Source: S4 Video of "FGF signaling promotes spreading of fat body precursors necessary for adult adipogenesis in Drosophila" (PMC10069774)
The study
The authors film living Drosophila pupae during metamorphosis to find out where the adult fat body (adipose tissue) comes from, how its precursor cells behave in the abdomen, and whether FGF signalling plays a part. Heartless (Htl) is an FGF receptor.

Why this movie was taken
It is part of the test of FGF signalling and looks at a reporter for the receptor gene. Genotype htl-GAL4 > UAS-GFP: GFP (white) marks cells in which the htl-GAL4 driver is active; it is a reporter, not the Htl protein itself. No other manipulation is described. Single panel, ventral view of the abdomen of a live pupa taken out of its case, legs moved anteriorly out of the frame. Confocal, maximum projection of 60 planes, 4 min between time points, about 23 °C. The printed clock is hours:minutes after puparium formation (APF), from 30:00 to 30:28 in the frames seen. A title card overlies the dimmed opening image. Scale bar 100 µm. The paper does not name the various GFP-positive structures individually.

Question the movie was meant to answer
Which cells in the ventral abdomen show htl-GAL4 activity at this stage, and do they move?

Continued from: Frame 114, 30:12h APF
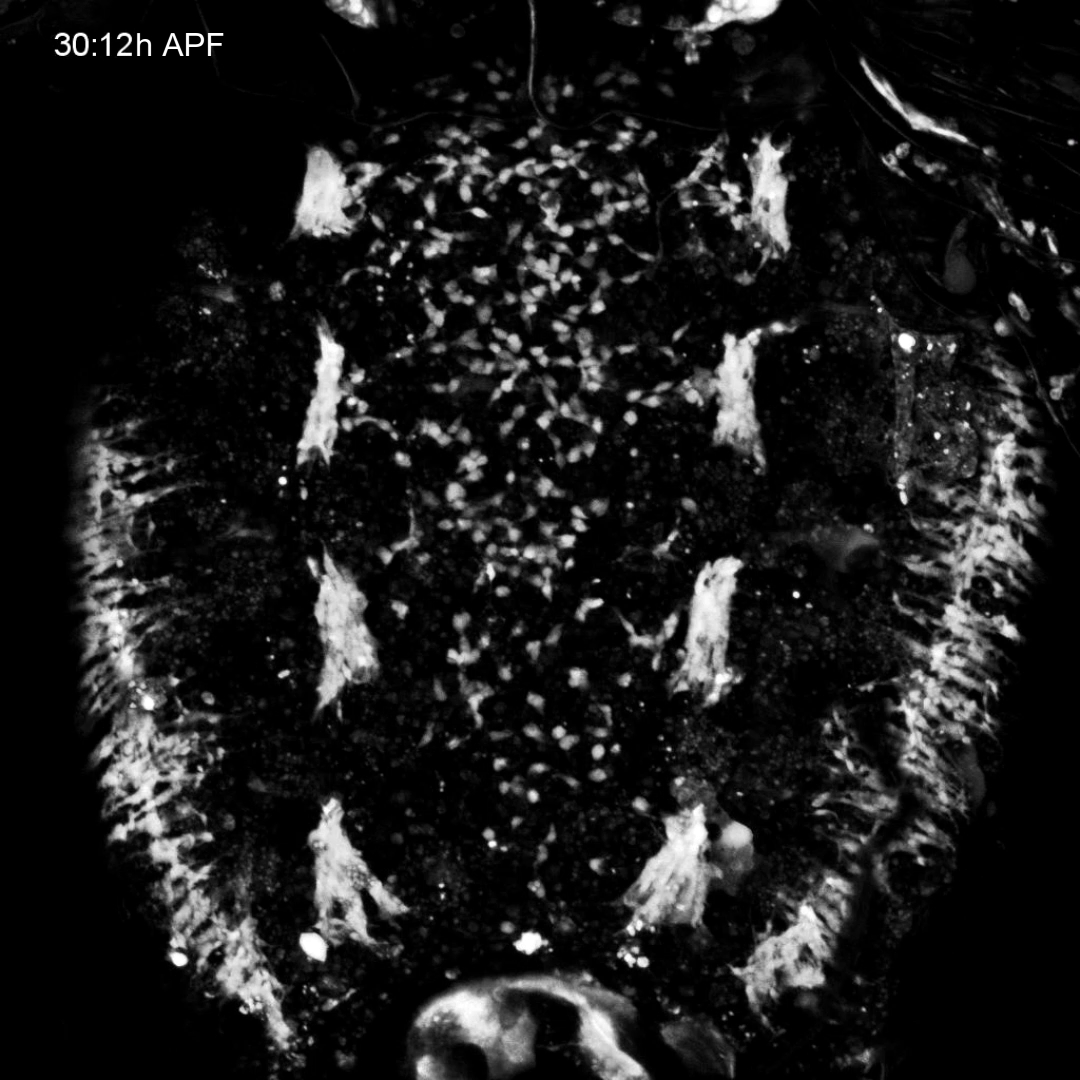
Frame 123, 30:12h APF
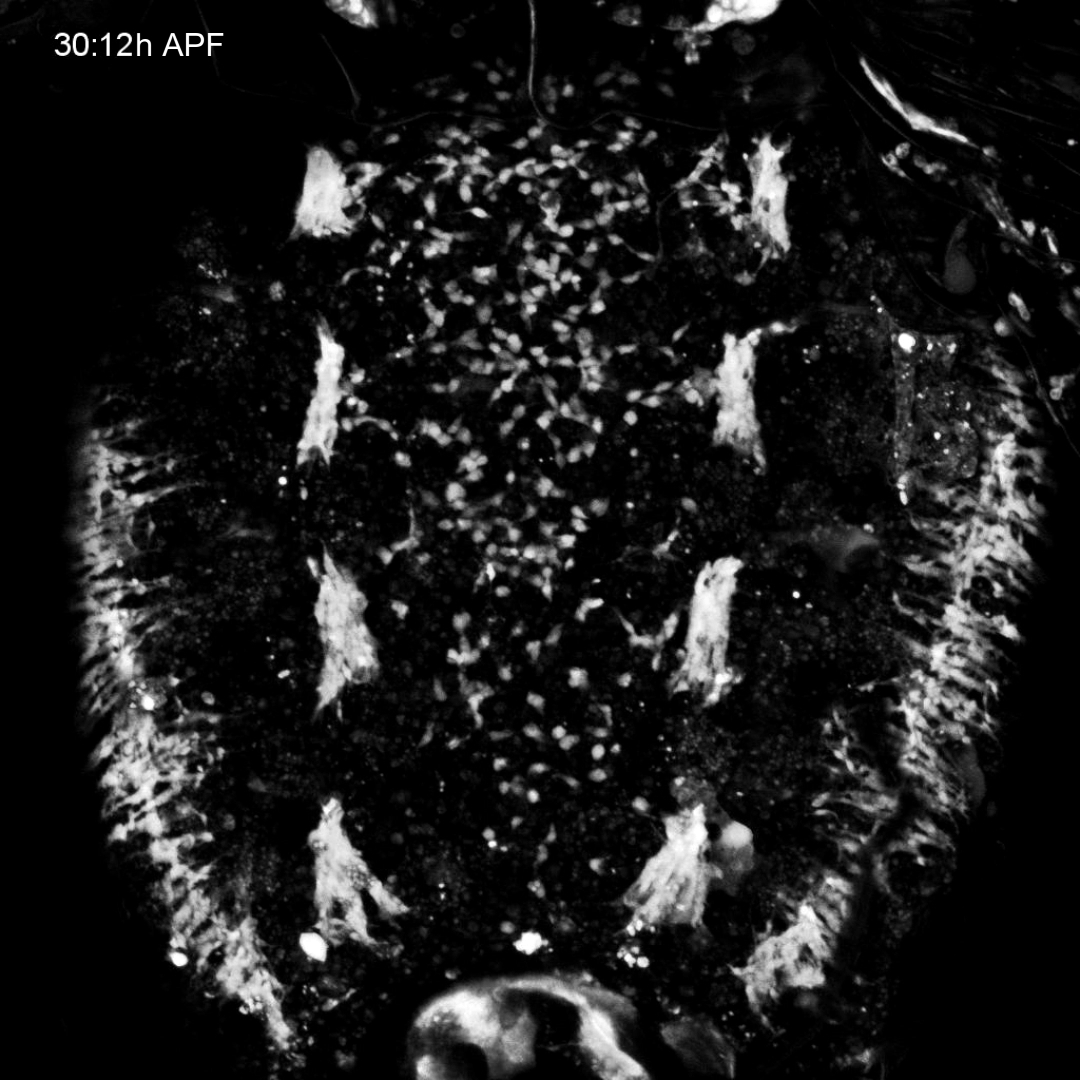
The pupa is still at 30:12, and every cell keeps its place and shape, so this interval adds nothing about migration or driver activity.

The held view does show where the separate cells meet the bands. GFP-positive cells cluster along the medial sides of the two anterior band pairs, including a short row that reaches one second-pair band, while the lateral sides are almost bare apart from a chain at that band's anterior end. If these were mainly myoblasts feeding the bands, they might be expected on both sides, though supply from the midline alone would also give this pattern. It fits equally well with a midline population that has spread outward only as far as the bands. Later frames could separate these readings if cells either merge into a band or pass beyond it; depth still prevents apparent contact from being read as fusion.

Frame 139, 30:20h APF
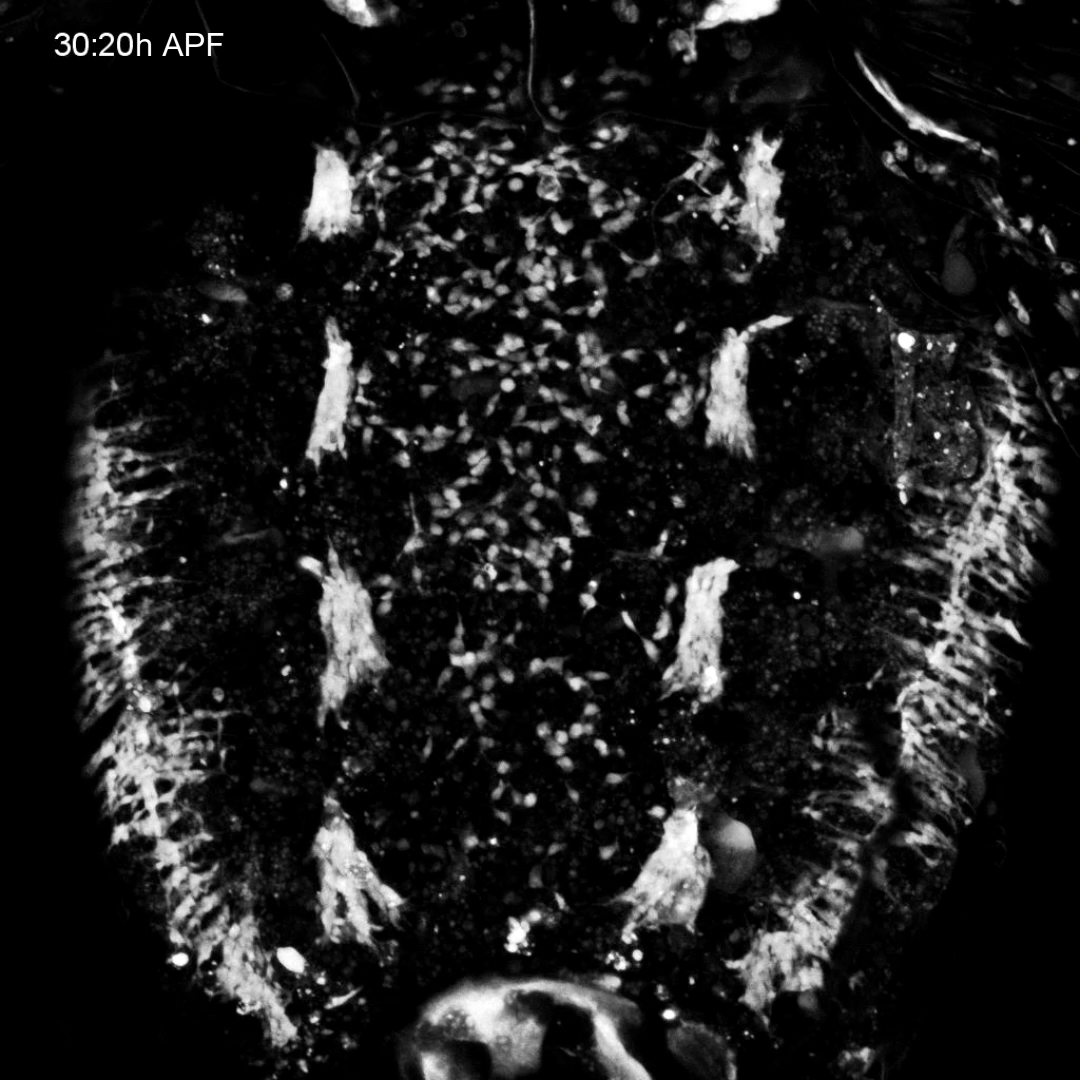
The midline cells keep crawling, and their contacts with the bands prove changeable. Cells that formed a row leading to one second-pair band bunch against its medial side by 30:16 and stay there at 30:20. Cells bridging toward the third-pair band on the same side instead become slimmer and separate. On the opposite side, where one cell lay just medial to the third-pair band through 30:16, three lie close together at 30:20; they may have crawled in or risen into view, and a division is possible but was not caught. No cell clearly merges into a band or passes beyond it, so neither myoblast fusion nor lateral spread past the bands is shown. The two branched cells still hold their stations while their processes change.

The bands go on converging at the same pace, about 10 µm more between the left and right members of the first two pairs, while bright spots between bands and lateral wall stay put. This steady approach from both sides supports narrowing of the underlying tissue. Histoblasts replace the larval epidermis during this period and the larval cells constrict and migrate, as filmed dorsally (PMC3314956); ventral histoblast nests form the ventral plates (PMC2672598). Anchored muscles are probably being carried by such remodelling, although no epidermal marker is present.

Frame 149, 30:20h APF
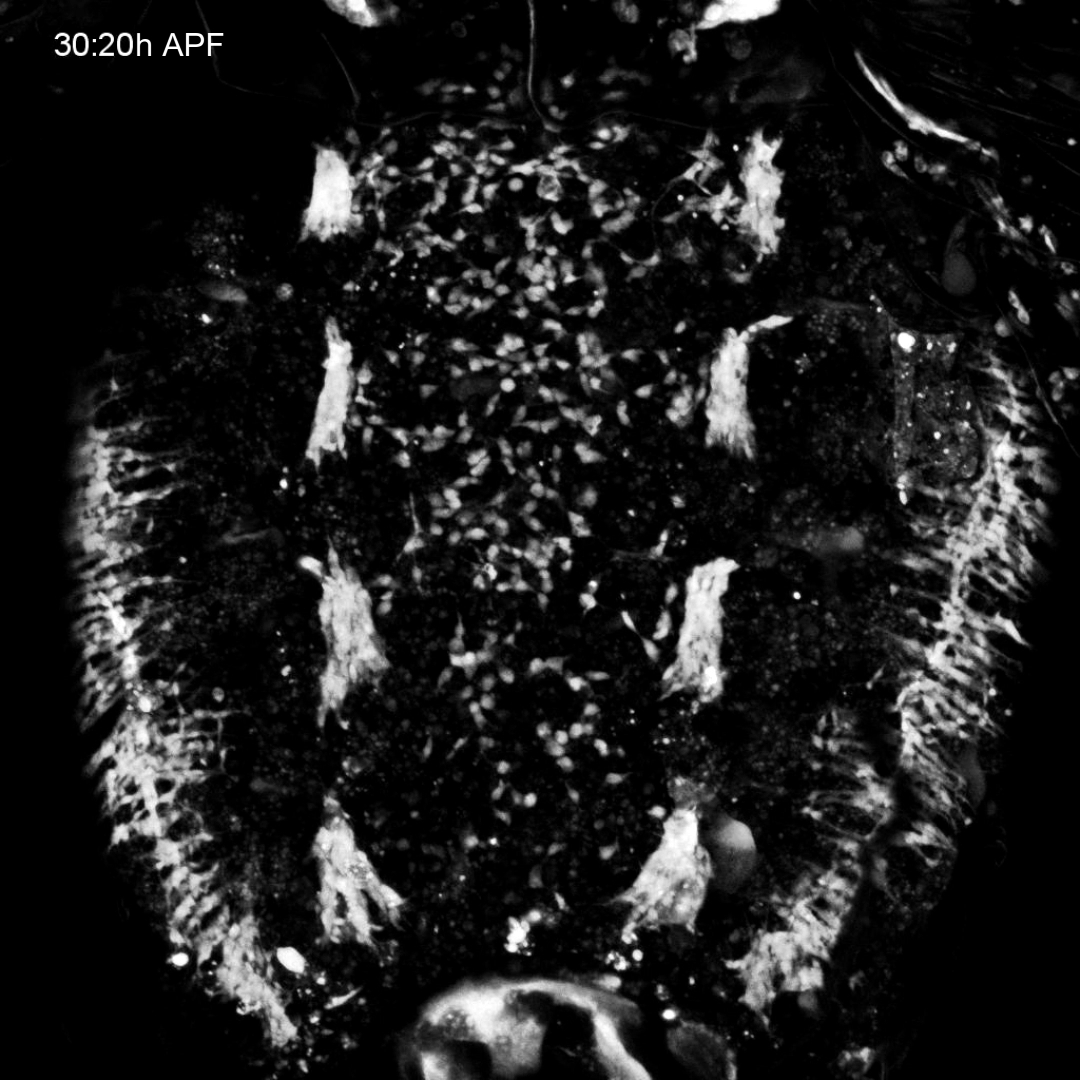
The pupa is still at 30:20, and every cell and band keeps its place and shape, so this interval adds nothing about migration, tissue narrowing or driver activity.

The held view does clarify the lateral wall. Many GFP-positive strips still lie in parallel across the body, crossed by thin links and a brighter lengthwise line where they meet or overlap. The better reading is muscle fibres under assembly, with the links probably myoblasts or cell processes between them. In flies, lateral abdominal muscles form as parallel fibres among many myoblasts, which would give this look, but the curved body wall seen in projection could also make separate layers appear joined. Heartless is reported in both founder and fusion-competent myoblasts of the pupa (PMC7190187), so signal in both fibres and links would be expected. The driver therefore probably marks the muscle lineage as well as the loose midline cells, so its activity alone cannot identify fat body precursors.

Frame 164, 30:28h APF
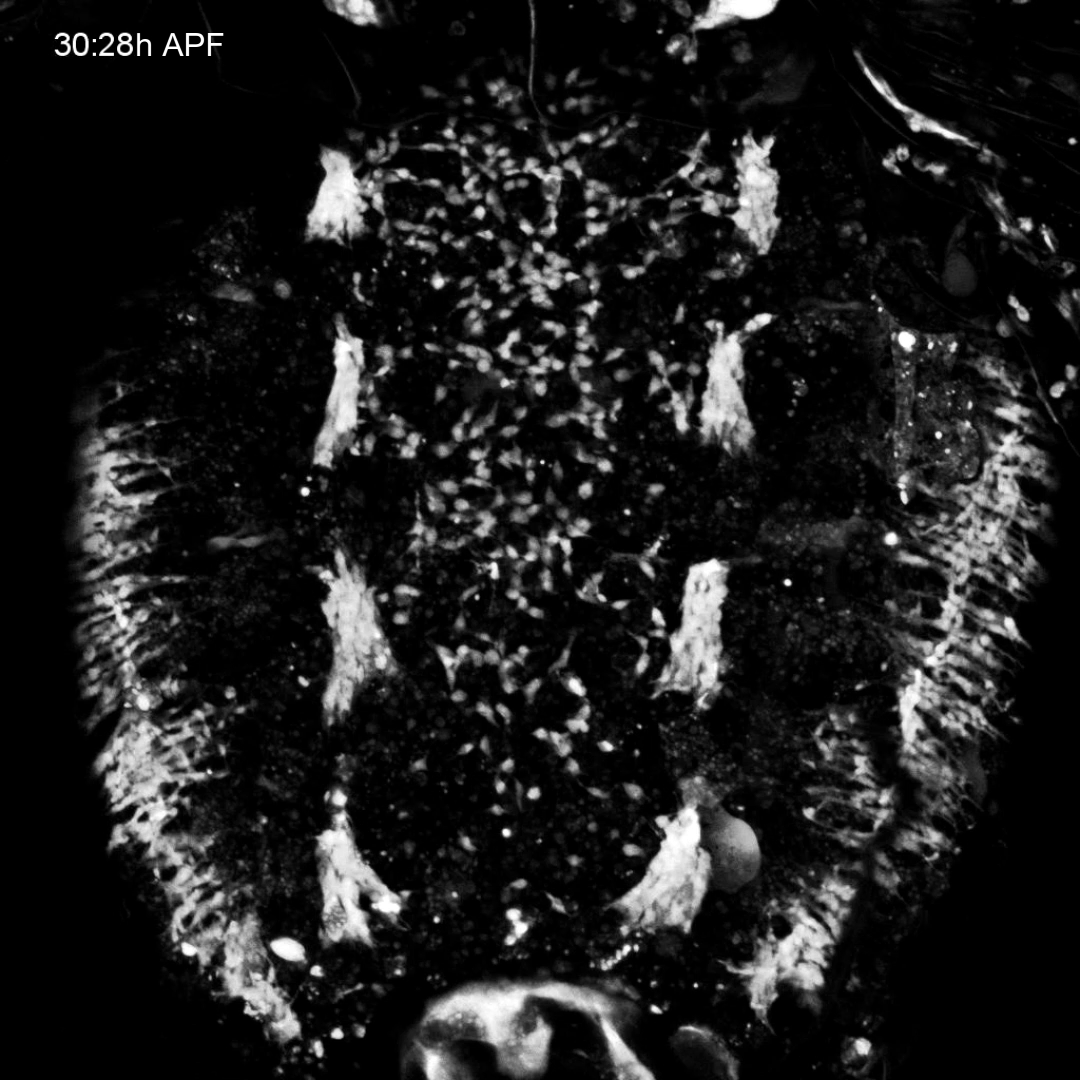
The separate midline cells keep crawling and changing neighbours, while the paired bands are still drawn toward the midline, the first two pairs closing by about another 7 µm. Cells beside one second-pair band string out along its medial flank by 30:28. On the opposite side, the few cells just medial to the third-pair band stay beside it and shift only slightly inward, so they show no further outward spread. No midline cell clearly passes beyond a band or merges into it, so the bands may limit spread, or 28 minutes may be too short to see it.

Near the other third-pair band, GFP-positive cells and thin processes curve around a dark round space at 30:24, then partly rearrange. They may be threading around a large unlabelled cell, perhaps larval fat. Lateral to one second-pair band, a faint round cell with bright inclusions travels toward the posterior by about 15 µm; it is probably a blood cell carrying debris, moving apart from the midline population.

Both branched cells hold their stations, apart from a slight inward shift like that of the bands, so they are probably anchored to the same narrowing tissue. The driver thus marks motile midline cells and more stationary, muscle-like structures; motility supports the precursor reading without proving fate.

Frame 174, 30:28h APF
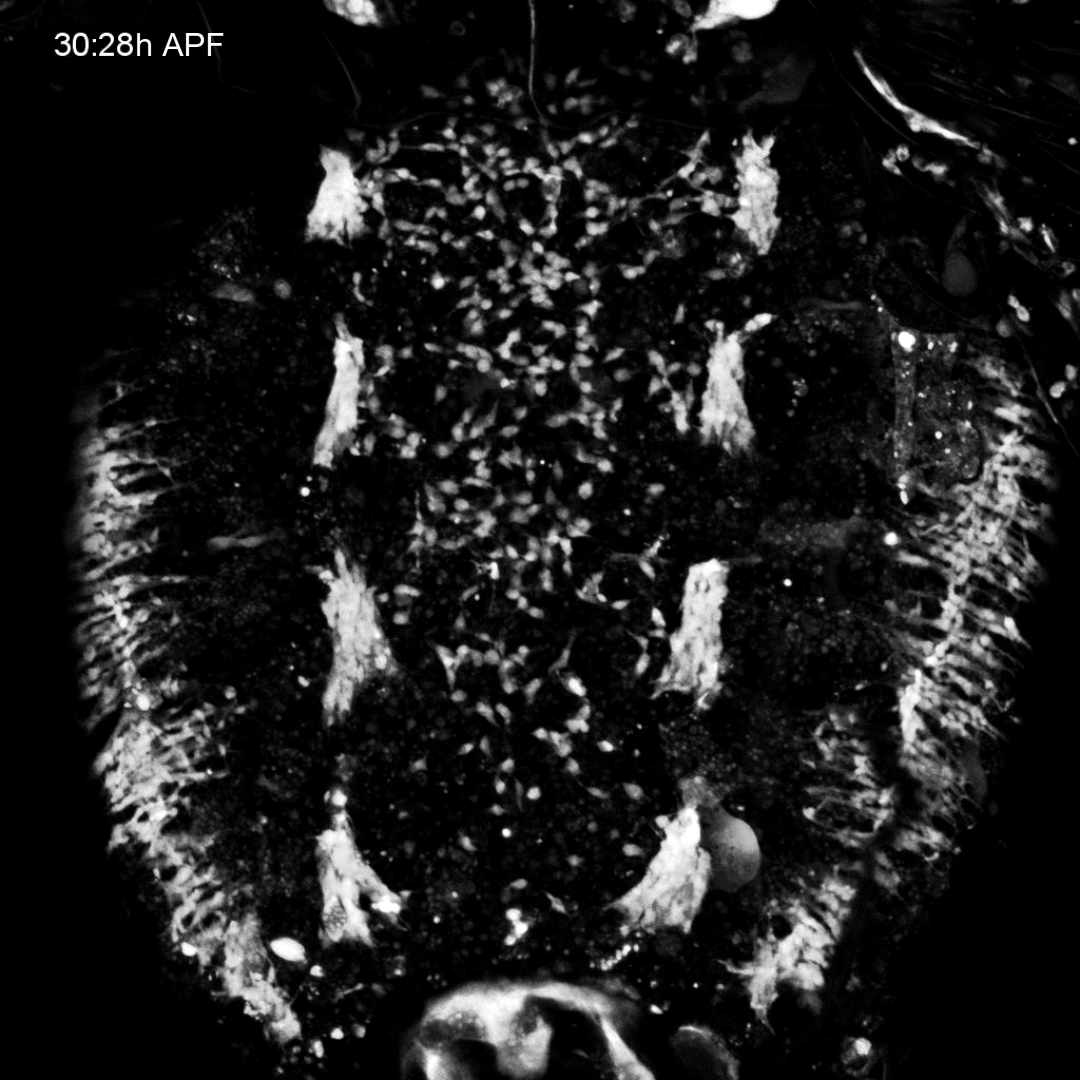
The pupa is still at 30:28, and every cell and band keeps its place and shape, so this interval adds nothing about migration, tissue narrowing or driver activity.

The held view does show that not every large cell here looks like larval fat. The rounded body beside one of the most posterior bands, roughly 35 by 50 µm, has a smooth signal and a sharp outline, brighter toward its anterior end, unlike the granular patches elsewhere between bands and wall. Loose larval fat cells are usually full of droplets that make them look mottled, so it could be another large cell type with weak driver activity, or a fat cell that has taken up or kept some GFP. Without a fat marker, it should not be used to argue that the driver is off in larval fat. The idea that old and new fat differ in htl-GAL4 activity therefore remains only a guess from this movie.

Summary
In the ventral abdomen of this pupa, htl-GAL4 is active in at least two kinds of tissue being built for the adult. Small, loose cells fill the midline region, crowded anteriorly and sparser posteriorly. They are the best candidates for fat body precursors. Paired lengthwise bands and lateral combs of parallel strips match the layout of adult muscles.

The opening images all show 30:00 under a fading title. From 30:04 the midline cells crawl, changing shape and neighbours every 4 minutes. Their protrusions are probably actin-driven. By 30:12 local groupings had reshuffled, and by 30:20 a few cells lay just medial to a third-pair band, where they stayed. Beneath the shuffling, cells at the flanks of the anterior population drift a few µm inward, much as the bands do. None clearly crossed a band or fused with it.

The anterior bands kept their form but drew together by roughly 26 to 28 µm between 30:04 and 30:28, at a nearly steady 1 µm per minute, probably carried by narrowing tissue. GFP showed no clear driver switching, and persistent GFP would hide a recent loss of activity.

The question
The movie answers partly. Clear frames from 30:04 onward show htl-GAL4 activity, present or recent, in separate midline cells, paired ventral bands, lateral strips, and a few branched or rounded cells. Comparing 30:04, 30:12, 30:20 and 30:28 clearly shows that midline cells move individually. The bands mainly shift inward with their surroundings. Sustained directional migration is not shown: most cells cannot be followed confidently at 4-minute spacing, and 28 minutes is short. In the study's other movies, cells followed as precursors with a different driver (OK6-GAL4) enter the abdomen from its anterior end between 15 and 25 h. From 30 h they occupy a similar anterior-rich midline field and stay broadly spread for the first half hour; they gather at the midline by about 33 h and then spread to both sides. The match in place and time supports the title's naming of the midline cells, but no fate marker here proves which cells they are. The reporter also cannot show Heartless protein or FGF signalling, or that either drives movement.

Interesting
1. The first two band pairs converge by 9 to 10% from 30:04 to 30:28, the third by about 7% and the most posterior by about 5%. Both sides move inward while lateral landmarks hold still, so rotation or shift of the whole body cannot explain it. The ventral body wall probably narrows in a graded way. Convergence is certain, its cause is not. Epidermal and tendon-cell markers imaged together would test it.

2. Two branched cells sit on either side of the midline between the second and third bands, reshaping processes while largely holding station. Their pairing suggests a fixed cell type, perhaps neural, glial or muscle-associated, but I am unsure. Lineage markers and longer imaging would help.

3. Beside one posterior band, a small bright body over a mottled patch at 30:04 gives way step by step to a much larger, smooth body; the large outline is already clear by 30:16, and its bright part keeps widening to 30:28. A deep cell probably moved gradually into the imaged volume, though swelling is possible. I am confident of the change, not its identity. Individual optical sections with fat, oenocyte and blood-cell markers would distinguish these.

